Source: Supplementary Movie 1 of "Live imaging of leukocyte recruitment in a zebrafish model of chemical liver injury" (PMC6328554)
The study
The authors use transparent zebrafish larvae whose hepatocytes express the bacterial enzyme nitroreductase (NTR). NTR converts the pro-drug metronidazole, added to the bath, into a cytotoxic compound. They characterise the resulting liver damage and film how leukocytes behave in and around the organ.

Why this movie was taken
It is the untreated control, to be compared with a similar movie of a larva after 24 hours of metronidazole. The liver is cyan (NTR fused to mTurquoise2, under the liver-specific fabp10 promoter). Neutrophils of the lysC reporter line are red (membrane-targeted mKate2). The larva is anaesthetised, embedded in agarose ventral side up and imaged by spinning disk confocal microscopy; the methods give 8 days post fertilization for liver imaging. Single panel; each frame is a Z-projection, so a red cell overlying the cyan area may lie at a different depth. The printed clock runs from 00:00 to 20:00 (min:s) over 61 frames, about 20 s apart. Scale bar 50 µm.

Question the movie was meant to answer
How do neutrophils in and near an untreated liver look and behave over 20 minutes, and does their number, position or shape change?

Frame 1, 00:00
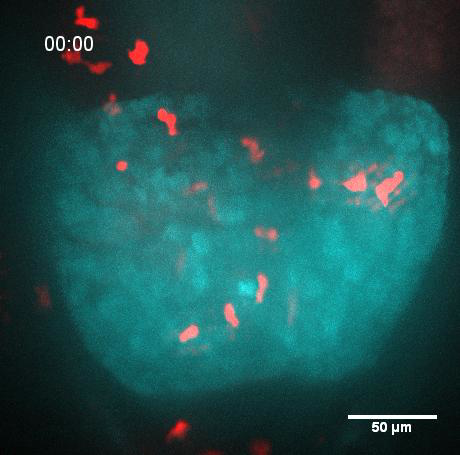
The liver of this larva is intact, and neutrophils are already present in and around it before any injury. Hepatocytes carry NTR fused to mTurquoise2, but without metronidazole the enzyme has no pro-drug to convert, so the marker simply outlines a living parenchyma. It forms a continuous, two-lobed organ with smooth margins. Its uneven brightness probably reflects differences in expression between hepatocytes and in tissue depth.

Hepatocytes normally metabolise nutrients and secrete bile and plasma proteins. In fish they are arranged as tubules around bile passages, while blood flows through narrow sinusoids along their outer, basal side (PMC11560876). Neutrophils patrol blood and tissue and, in other injury models, crawl toward signals from damaged cells. This control asks what they do when no drug-induced damage calls them.

Roughly a dozen distinct lysC-positive neutrophils overlie the liver, with several more beyond its margins, some clustered next to one lobe. Three deep in the organ are short, smooth rods about 15 µm long, probably moulded by sinusoids, whereas others are lobed or angular, shapes typical of crawling cells, and one is compact and round. Fainter cells probably lie deeper. The projection cannot prove which cells are inside the liver, and a single frame cannot show which are moving, so this is a baseline for number, position and shape.

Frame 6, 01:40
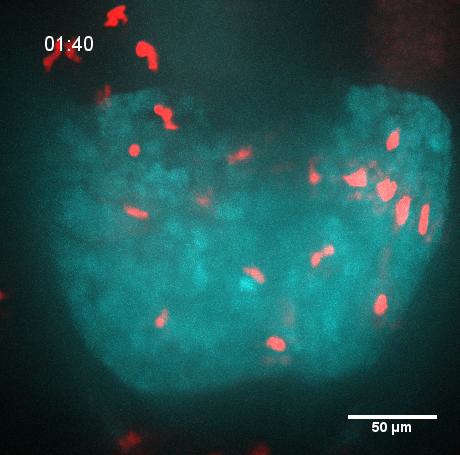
Neutrophils pass rapidly through this uninjured liver while others crawl or stay put, so a resting organ still has leukocyte traffic. At 00:40 two smooth streaks about 50 µm long appeared and were gone 20 s later. They are as wide as the rods but about three times longer, so each is probably a neutrophil carried along a sinusoid by blood and blurred by its own motion, though true stretching is possible. One streak replaced a deep rod that then vanished; a cell sat near the end of the other in the next frame and then moved farther along the margin of that lobe.

By 01:40 three more neutrophils lie near that margin, probably delivered by blood, as they appeared between frames. The round cell moved only about 11 µm, a crawling pace, while an angular cell stayed in place and its neighbour rounded up.

About 16 cells now overlie the liver, but with intact parenchyma and cells both leaving and arriving, this more likely reflects turnover than injury-driven recruitment.

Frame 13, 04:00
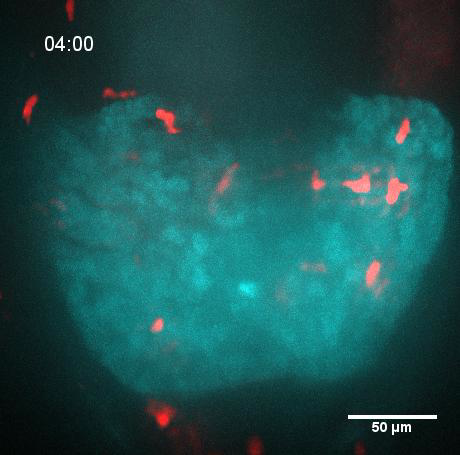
Neutrophils now leave the uninjured liver faster than they arrive, which supports turnover rather than recruitment: about 16 cells overlay it at 01:40, but only about eight distinct ones remain, plus some faint, possibly deeper cells. Two neutrophils along the lobe margin vanished between 01:40 and 02:00, too fast for crawling, so blood probably carried them off. At 02:40 another formed a curved streak at least 50 µm long, just after a nearby rod disappeared; that cell was probably swept along a curved vessel.

Others crawl. One rod pinched into a dumbbell, as if squeezing through a narrow space, then moved about 35 µm toward the lateral margin in 100 s before fading. The round cell elongated and moved, then disappeared after 03:20, into blood or out of focus. A newcomer first seen at 02:40 has stayed, while three neutrophils in the other lobe hold position, one extending protrusions, so staying put need not mean inactivity. The hepatocyte marker shows no visible tissue loss.

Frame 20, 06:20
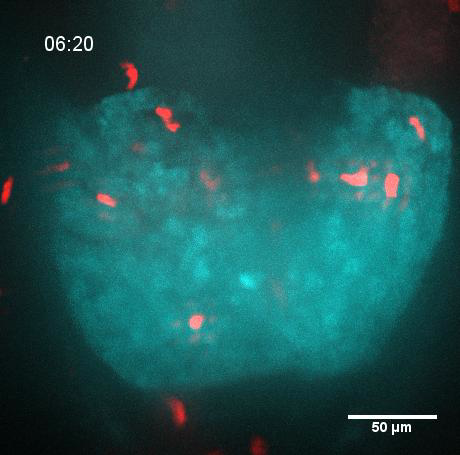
Neutrophil traffic through the uninjured liver is now roughly balanced: seven or eight distinct cells overlie it, about as many as at 04:00, so the earlier net loss has not continued. A rod-shaped cell appeared near one lobe's margin at 04:20, rounded up and was gone by 05:00. In the other lobe, the newcomer that had lodged earlier lengthened to about 25 µm and shifted about 17 µm caudally by 05:00, then vanished within 20 s, so blood flow probably pulled it loose.

A deep neutrophil stayed put from 04:40 to 05:20, then travelled about 35 µm laterally in a minute in uneven steps, still a rod. It retraces, within a few µm, the path an earlier rod took from about 01:20, so both probably followed one sinusoid, crawling or pushed by intermittent flow. Outside the liver, another covered nearly 50 µm along the flank in 140 s, a brisk crawling pace, without turning toward the organ.

Resident-like cells remain dynamic. One near the tip of a lobe rounded, then re-elongated along a new axis with little net travel, probably repolarising its actin cytoskeleton, and the angular cell's neighbour retracted a side protrusion. Hepatocytes show no visible loss.

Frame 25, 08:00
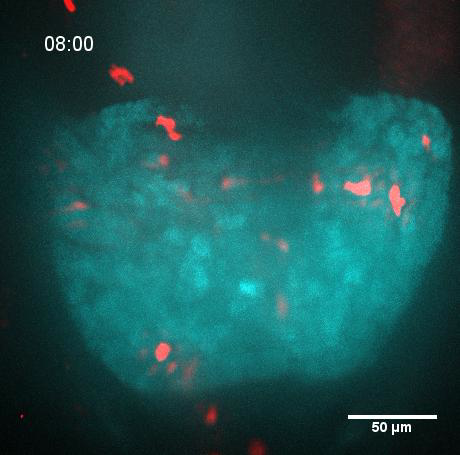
Neutrophil traffic is now mostly crawling: no smooth streak like the earlier ones appears, and about seven distinct cells still overlie the liver, so nothing suggests recruitment.

One neutrophil near the caudal margin shows a crawling cycle: the round cell stretches into a rod by 07:00, advances, then draws up and is compact again by 08:00, about 23 µm away after allowing for a few µm of whole-organ drift. Actin-driven extension followed by actomyosin contraction of the rear probably powers this. The lateral rod first creeps, then advances faster after 07:20 and dims, probably going deeper along a sinusoid.

The angular cell holds its place while its neighbour becomes pointed and lobed. Beyond the opposite lobe, a curved neutrophil loses contact in projection with the liver margin and folds into a compact shape; the flank crawler leaves the field.

Some faint spots move with bright cells at fixed offsets, so they are probably optical copies, and earlier mentions of deeper cells may be overestimates. The hepatocyte marker shows no tissue loss.

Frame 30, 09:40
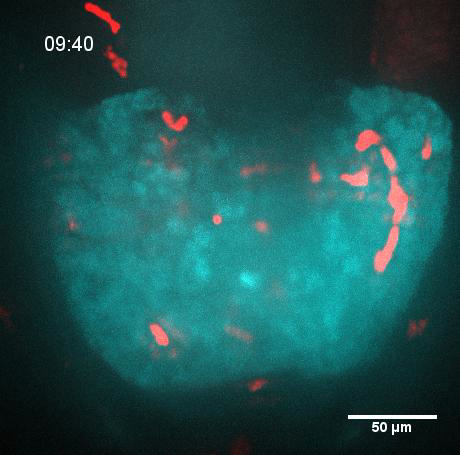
Blood-borne traffic has probably resumed alongside crawling. At 09:40 a chain of lysC-positive segments suddenly spans about 80 µm of one lobe, following a curve through the site of a neutrophil that had stayed nearly in place until 09:20. That is too fast for crawling and the curve suggests a sinusoid. One passing neutrophil, caught at successive positions as the stack was acquired, could produce the beading; a train of several cells arriving together could too. If the segments persist, they are cells that have lodged there.

The caudal crawler stretches into a rod by 09:00, then shortens and tilts, with only a few µm of net travel once organ drift is allowed for: it changes shape more than it migrates. The angular cell stays anchored, while one in the opposite lobe bends into a V. Outside the liver, an elongated neutrophil enters the field and advances about 25 µm toward the organ, probably crawling; one cell is not evidence of recruitment. The hepatocyte marker remains intact.

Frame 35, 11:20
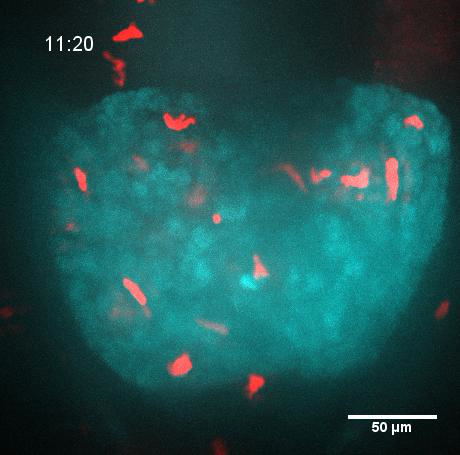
The uninjured liver did not retain the neutrophils that streaked through it: by 10:00 the 80 µm chain is gone, leaving one compact cell where the earlier neutrophil sat. The other segments were therefore fast passers, one cell or several, probably carried by blood rather than lodging. The cell left behind then lengthens to a rod of about 24 µm near the chain's path, so a sinusoid probably shapes it.

Crawling now dominates. The caudal crawler, which had mostly changed shape, now migrates steadily about 28 µm as a rod, while a central neutrophil brightens, elongates, travels about 24 µm and becomes triangular. The angular cell stays anchored, and the V-shaped cell extends several protrusions.

About a dozen cells now overlie the liver, up from seven or eight. At least three brightened over successive frames while moving slowly, so they probably climbed from deeper planes, though real arrivals cannot be excluded. Hepatocytes show no tissue loss, so the rise is weak evidence for recruitment.

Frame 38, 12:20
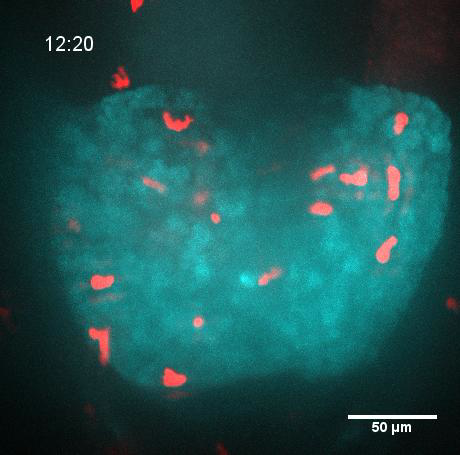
Neutrophils keep arriving in and leaving this uninjured liver, but most of the change is crawling and repolarisation. In one lobe a rod absent at 11:20 appears within 20 s and then stays nearly in place, so blood probably delivered it and it lodged. Elsewhere a rod near the lateral margin and another neutrophil at the caudal margin each vanish between frames.

Three cells travel about 20-25 µm in the minute, a fast crawl. One bends and draws up into an oval, another swings its axis while shortening, and the third sharpens from a blur as it reaches the lobe margin, then splits into two arms, supporting a climb from deeper tissue. A faint rod becomes a dot about 6 µm wide, too small for simple rounding, so it has probably turned end-on into a vertical sinusoid.

About 14 distinct cells overlie the liver, still within the earlier range, and the parenchyma is intact, so fluctuating traffic explains this better than recruitment.

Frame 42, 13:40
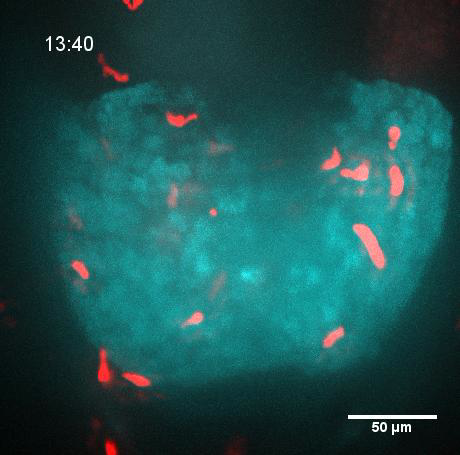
Blood probably restarts the fast exchange of neutrophils in one lobe, while cells elsewhere crawl. A rod near that lobe's lateral side is gone by 12:40. Another rod first appears at 13:20, and one of the same 15 µm length lies about 35 µm caudally at 13:40; if it is the same cell, flow carried it, because that is too far to crawl in 20 s. Also by 13:40, a neutrophil that had become triangular is gone, and a smooth rod about 29 µm long lies nearby, either that cell swept into a sinusoid and stretched or blurred, or a newcomer.

At the caudal margin, a neutrophil flattens and migrates about 21 µm, half of it in the last 20 s, while its two-armed neighbour retracts one arm and becomes spindle-shaped. Near the lateral margin of the same lobe, the cell that had swung its axis narrows into a rod and creeps laterally. One small dot grows into a teardrop in place, supporting an end-on cell tilting into view; the faint streak beside it is probably a deeper neutrophil.

About a dozen distinct cells overlie intact parenchyma, so there is still no net recruitment.

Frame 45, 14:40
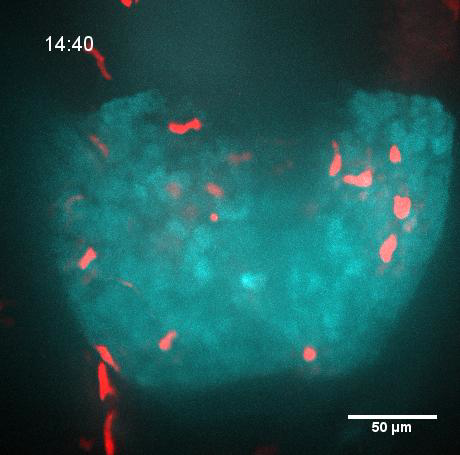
Blood flow probably carries neutrophils past and into the uninjured liver again, and this time some cells stay. At 14:20 a beaded, lysC-positive chain spans about 40 µm between the lobes, then is gone by 14:40: one fast cell caught repeatedly, or several. It may lie in a vessel draining toward the heart, though its direction is unknown. In line with it, a dimmer neutrophil also first appears at 14:20 and remains, so it may be a passer that lodged.

In the opposite lobe, the 29 µm rod shortens to a compact cell within 20 s and stays nearby, consistent with a flow-borne or stretched neutrophil slowing and recoiling. The cell above it rounds up and moves only about 12 µm.

At the caudal margin, a neutrophil crawls about 23 µm past its slower neighbour. Another stretches into a rod and then draws up, advancing about 17 µm, while a third rounds up. With about a dozen distinct cells and intact parenchyma, exchange still explains this better than recruitment.

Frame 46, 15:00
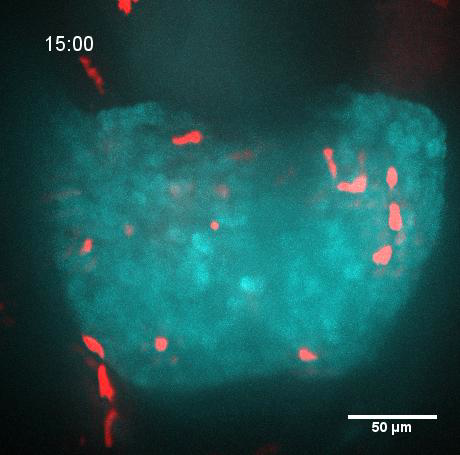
The whole liver is displaced over these 20 s, so most of the apparent neutrophil movement is passive. The fronts of both lobes shift caudally and deform by roughly 3-6 µm, one lobe's flank moving inward, while the caudal margin barely moves, probably because of gut movement or a body twitch. A small central spot about 6 µm wide, which has held its place since 09:00, and the anchored cells ride along with the tissue.

Beyond that drift, one neutrophil near the lateral side of a lobe moves about 7 µm against the shift and becomes smaller, and another at the caudal margin creeps outward about 9 µm; both are probably crawling. In the opposite lobe, a compact cell lengthens, the one above it moves about 13 µm, only partly with the tissue, and a pointed cell near the lobe's inner edge thins into a dumbbell. Near the caudal edge, a round cell forms a point as another rounds up.

One rod disappears and a nearby cell dims, while a faint dot appears. Blood-borne exchange is possible, but the shift may simply have changed their depth. About a dozen cells over intact parenchyma still show no net recruitment.

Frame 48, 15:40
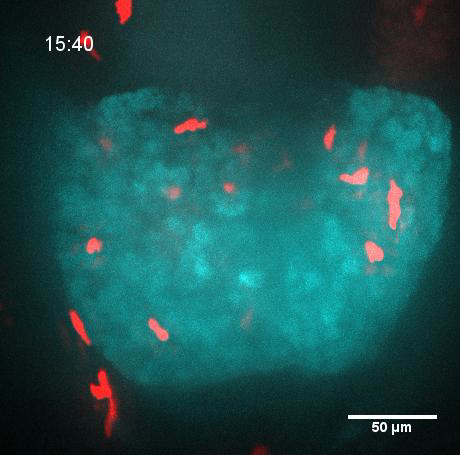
Neutrophils keep repolarising and touching one another while the liver springs back forward, by about 8 µm at one lobe's front, 4 µm at the other's and 1-2 µm caudally, so much apparent motion is still passive. Near the caudal margin, the round cell extends into a rod about 15 µm long within 20 s, but has advanced only about 5 µm beyond drift.

Its spindle-shaped neighbour crawls about 10 µm forward along the liver edge, pulling away from a cell that stays behind, branches and now touches or overlaps the neutrophil beyond it. In the opposite lobe, two separate neutrophils close their gap into one 27 µm outline: probably contact or overlap, not fusion, though loss of one and stretching of the other is possible. The dumbbell shortens as it moves forward.

Another caudal neutrophil is gone by 15:40, and by 15:20 the small central spot is gone after about six minutes in place, through blood flow or a depth change. About ten distinct cells overlie intact parenchyma, so nothing suggests recruitment.

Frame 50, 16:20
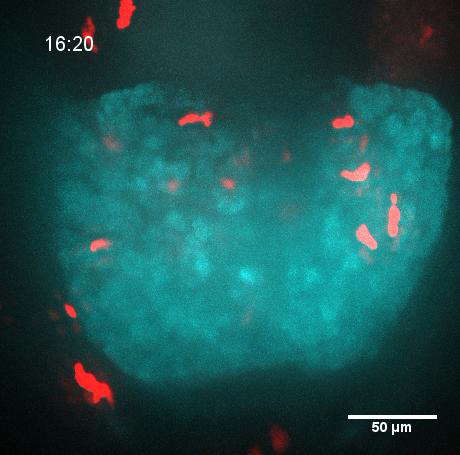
Neutrophils are leaving or repolarising rather than accumulating. In the caudal liver, the rod lengthens slightly by 16:00 and is gone 20 s later with no nearby cell to account for it, so blood probably carried it off, though a move out of focus is possible. Beyond the margin, the branched cell's trailing partner draws in its tail by about 17 µm, making the pair compact. The neutrophil ahead creeps forward and shortens to about 8 µm, probably by tilting or going deeper.

In the opposite lobe, one cell stretches to about 25 µm, then draws up its rear and ends about 9 µm forward, as in actomyosin-driven crawling. The 27 µm outline beside it shortens, then narrows into a small knob, but no second cell separates, weakening the earlier contact reading in favour of one stretched cell. Near the lobe's inner edge, another neutrophil swings its axis about 90°, probably by extending a new front.

About eight distinct cells overlie intact parenchyma, with slight forward drift.

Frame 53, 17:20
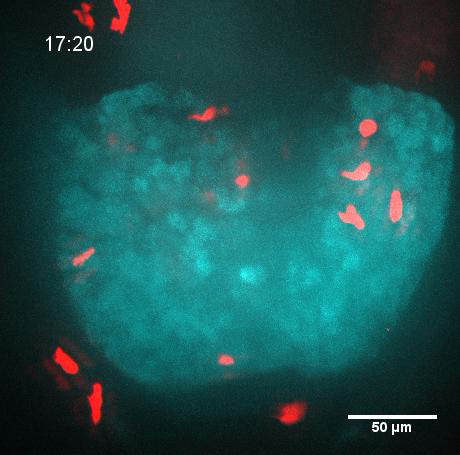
The interval is dominated by crawling, with only one cell likely to have arrived by blood. In the lobe with four neutrophils, one moves steadily about 14 µm laterally, drawing up from a dumbbell into a smooth sphere, while another advances about 14 µm and splits its front into two protrusions, probably competing actin-rich leading edges. Beside them, the cell with a knob absorbs it and becomes a rod of about 18 µm, further supporting one stretched cell rather than two in contact. The angular cell stays anchored.

Just outside the liver, the branched neutrophil and its partner part, leaving a gap of about 12 µm, so their contact was transient and they did not build a cluster. The shortened cell ahead of them is gone by 16:40, probably deeper or carried off.

A compact neutrophil first appears near the caudal margin at 17:20, probably delivered by blood; another outside moves about 16 µm toward the organ. About eight cells still overlie intact parenchyma, so there is no net recruitment.

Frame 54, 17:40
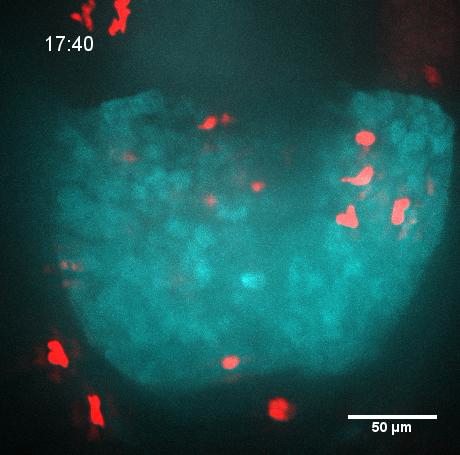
Neutrophils mainly reshape in place, with no new accumulation, while the liver slips back caudally by about 3-4 µm, reversing the earlier forward shift. The lateral rod is replaced by faint fragments roughly 10 µm nearer the margin, so it either sank deeper along a sinusoid or was carried away by blood, leaving another cell faintly visible. The compact newcomer near the caudal margin remains and rounds out, supporting arrival followed by lodging.

In the four-cell lobe, the forked cell pulls its two protrusions into a compact triangle, so neither front has clearly won, and the rod shortens and bends. The sphere and the angular cell largely ride with the tissue. In the opposite lobe, a small neutrophil moves about 8 µm medially beyond drift, a fast crawl if it is the same cell.

Outside, the former partners separate further, to about 20 µm, while the cell that had approached the organ rounds up and moves mostly alongside it. About seven distinct cells overlie intact parenchyma.

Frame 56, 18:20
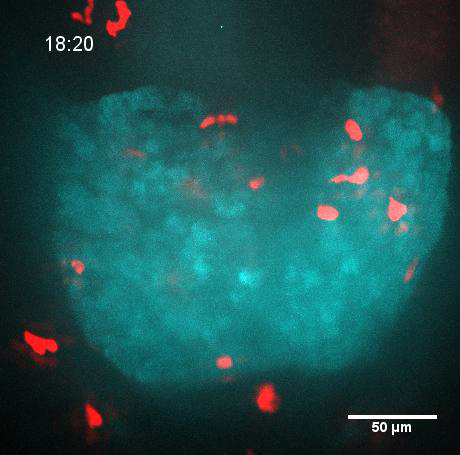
Neutrophils crawl and change depth in this interval, while the count over the liver rises from about seven to nine or ten. The fragments near the lateral margin resolve into a compact cell by 18:20, favouring the earlier idea that the rod sank and has now come back up. Near the opposite margin, a rod about 14 µm long appears as a faint one roughly 40 µm forward disappears. That is too far to crawl in 20 s, so blood probably carried one cell along or exchanged two.

In the four-cell lobe, the once-forked cell rounds up and moves about 11 µm medially beyond drift, mostly in the last 20 s, as in rear contraction. The sphere elongates. The angular cell keeps its place but lengthens a thin process toward the midline, so anchoring does not stop it protruding, while its neighbour, the bent rod, shortens into a triangle. At the other lobe's inner edge, spots join into a 21 µm beaded row, either one squeezed cell or adjacent cells.

Outside, one former partner bends and crawls about 11 µm away from the organ, while two others advance 7-14 µm toward it. These opposing directions and intact parenchyma argue against recruitment.

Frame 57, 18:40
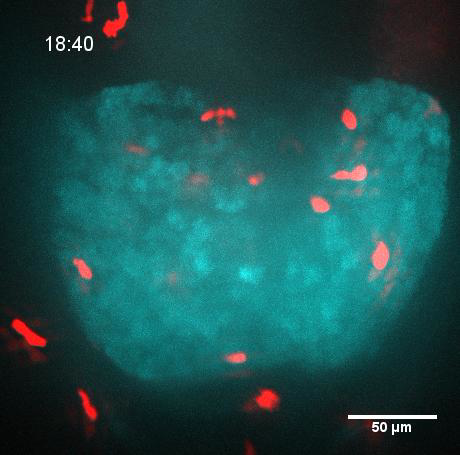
One of the longest-staying neutrophils in this liver probably let go: the neighbour of the angular cell, whose place has been occupied since 00:00, is gone by 18:40. A smooth oval of similar brightness, about 17 µm long, now lies some 28 µm caudally, against the tissue's forward shift of roughly 2-4 µm. Crawling could not cover that in 20 s, so blood flow probably swept it along after adhesion loosened. The rod near that margin, only transient, vanished at the same time. It could instead have become the oval, but it was dimmer. The angular cell itself stays anchored, its thin process still extended.

Elsewhere neutrophils polarise. The compact cell at the opposite margin extends to about 14 µm and brightens, while the caudal newcomer elongates and creeps about 7 µm along the edge. The beaded row mostly rides with the tissue. Outside, a lobed cell slims into a rod and moves about 8 µm away from the liver.

About nine cells overlie intact parenchyma. A long-anchored neutrophil can apparently be released while the one beside it stays, again favouring turnover over recruitment.

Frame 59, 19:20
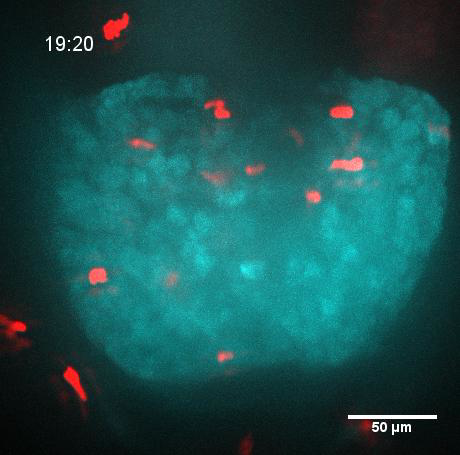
Blood probably carries the oval neutrophil onward: it is gone by 19:00, so it paused only briefly after apparently being swept along, if it was the released neighbour of the angular cell. A bright neutrophil just beyond the caudal margin vanishes in the same 20 s, too abruptly for crawling in the plane, though a depth change is possible.

The remaining cells mainly crawl and repolarise as one lobe's front drifts forward about 3-5 µm and the other lobe moves less. At a lateral margin, a rod draws up into a compact cell while moving about 9 µm inward. In the four-cell lobe, now reduced to three, the angular cell holds its place, and the front oval rounds up by 19:00, then extends across its former axis, probably building a new actin-rich front. The beaded row in the other lobe folds into a two-lobed shape, favouring one squeezed cell over several.

Outside, a broad-fronted, tapered neutrophil crawls about 14 µm forward along the flank, and its neighbour retreats from the liver. About nine distinct cells, plus faint ones, still overlie intact parenchyma, without net recruitment.

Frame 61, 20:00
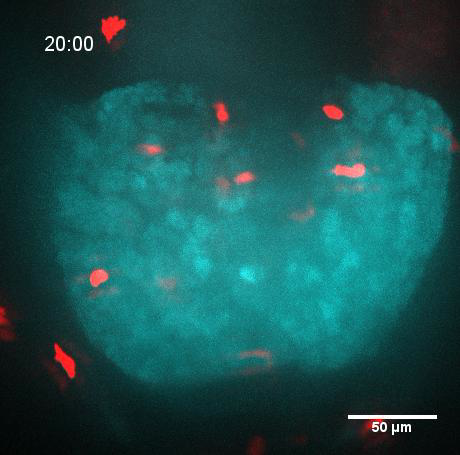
The neutrophils end the recording as they spent it, crawling, changing depth and probably being carried by blood, while the liver slips back caudally by about 2-4 µm. The caudal newcomer, lodged for more than two minutes, is lost between 19:40 and 20:00. A dim, hooked trace about 17 µm along the margin suggests that flow took it or that it left focus. Medially in one lobe, a compact cell stretches to about 14 µm, then fades to a faint arc, probably entering deeper tissue along a sinusoid.

The front oval, beyond drift, tapers and advances about 6 µm medially. The two-lobed cell draws in an arm, further favouring a single cell. Outside, the flank crawler covers about 14 µm in 40 s, extending a pointed front alongside the organ rather than into it.

Seven or so distinct cells, plus faint ones, overlie intact parenchyma. In this larva, numbers fluctuated between about seven and 16 without sustained accumulation: turnover and active shape change, not injury-like recruitment.

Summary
Neutrophils pass through this untreated liver, lodge briefly, crawl and leave, while the NTR-mTurquoise2-expressing parenchyma shows no visible loss. With no metronidazole for NTR to convert, the hepatocytes should not be damaged by it. About a dozen cells overlie the liver at 00:00 and 16 at 01:40, falling to seven or eight by 04:00. The count recovers to 12-14 around 11:20-14:40, then drops to seven or so, plus faint ones, at 20:00.

Streaks and chains (00:40, 02:40, 09:40, 14:20) that vanish within about 20 s are probably cells carried by blood. Slower cells elongate, fork, round up and advance, consistent with actin-driven protrusion and actomyosin contraction. Rods are probably moulded by sinusoids. Some sites stay occupied for many minutes, but one of the long-held ones empties at 18:40. Organ drift of a few µm, notable after 14:20, carries cells passively. Outside, neutrophils crawl toward, along and away from the organ.

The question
The movie answers this partly. Shape and position clearly change: the frames at 00:00, 09:40, 14:40, 17:40 and 20:00 show rods, spheres, lobed and forked cells in changing arrangements. Number fluctuates between about seven and 16 without sustained accumulation, and crawling shows no consistent direction toward the liver.

Counts are approximate because cells change depth, projections mix planes, and faint optical copies can resemble deeper cells. At 20 s intervals, fast cells cannot be followed individually, so blood transport is inferred. One larva over 20 minutes provides only a baseline. In the paper's companion movie of one metronidazole-treated larva, the hepatocyte label is broken into rounded bodies, streaks also occur, and only about two to eight bright neutrophils are in view at a time. That pair alone does not show accumulation after injury; replicates are needed.

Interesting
First, the 80 µm beaded chain at 09:40 could be one neutrophil crossing a sinusoid during stack acquisition, or a train of cells. Fast transit is likely; cell number is uncertain. Single-plane, high-speed imaging with a vascular reporter would distinguish them.

Second, two neighbouring sites in one lobe differ. The angular cell's site is occupied in every frame, while its neighbour's, occupied through 18:20, is empty from 18:40. Local adhesion, perhaps to endothelium or macrophages, could hold cells. Occupancy is sure, single-cell identity less so. Photoconverting individual neutrophils, with endothelial and macrophage reporters and integrin inhibition, would test this.

Third, neutrophils reuse routes and stopping places. Two rods follow nearly the same lateral path in one lobe, from about 01:20 to 03:20 and from 05:20 to 08:00. In the other lobe, one spot where two paths meet is occupied in six separate bouts (starting at 00:40, 02:40, 09:40, 11:40, 13:40 and 18:40), lasting from a single frame to nearly three minutes. A branching sinusoid that catches passing cells would explain this, but no vessel is labelled. Vascular labelling with repeated tracking would test it.

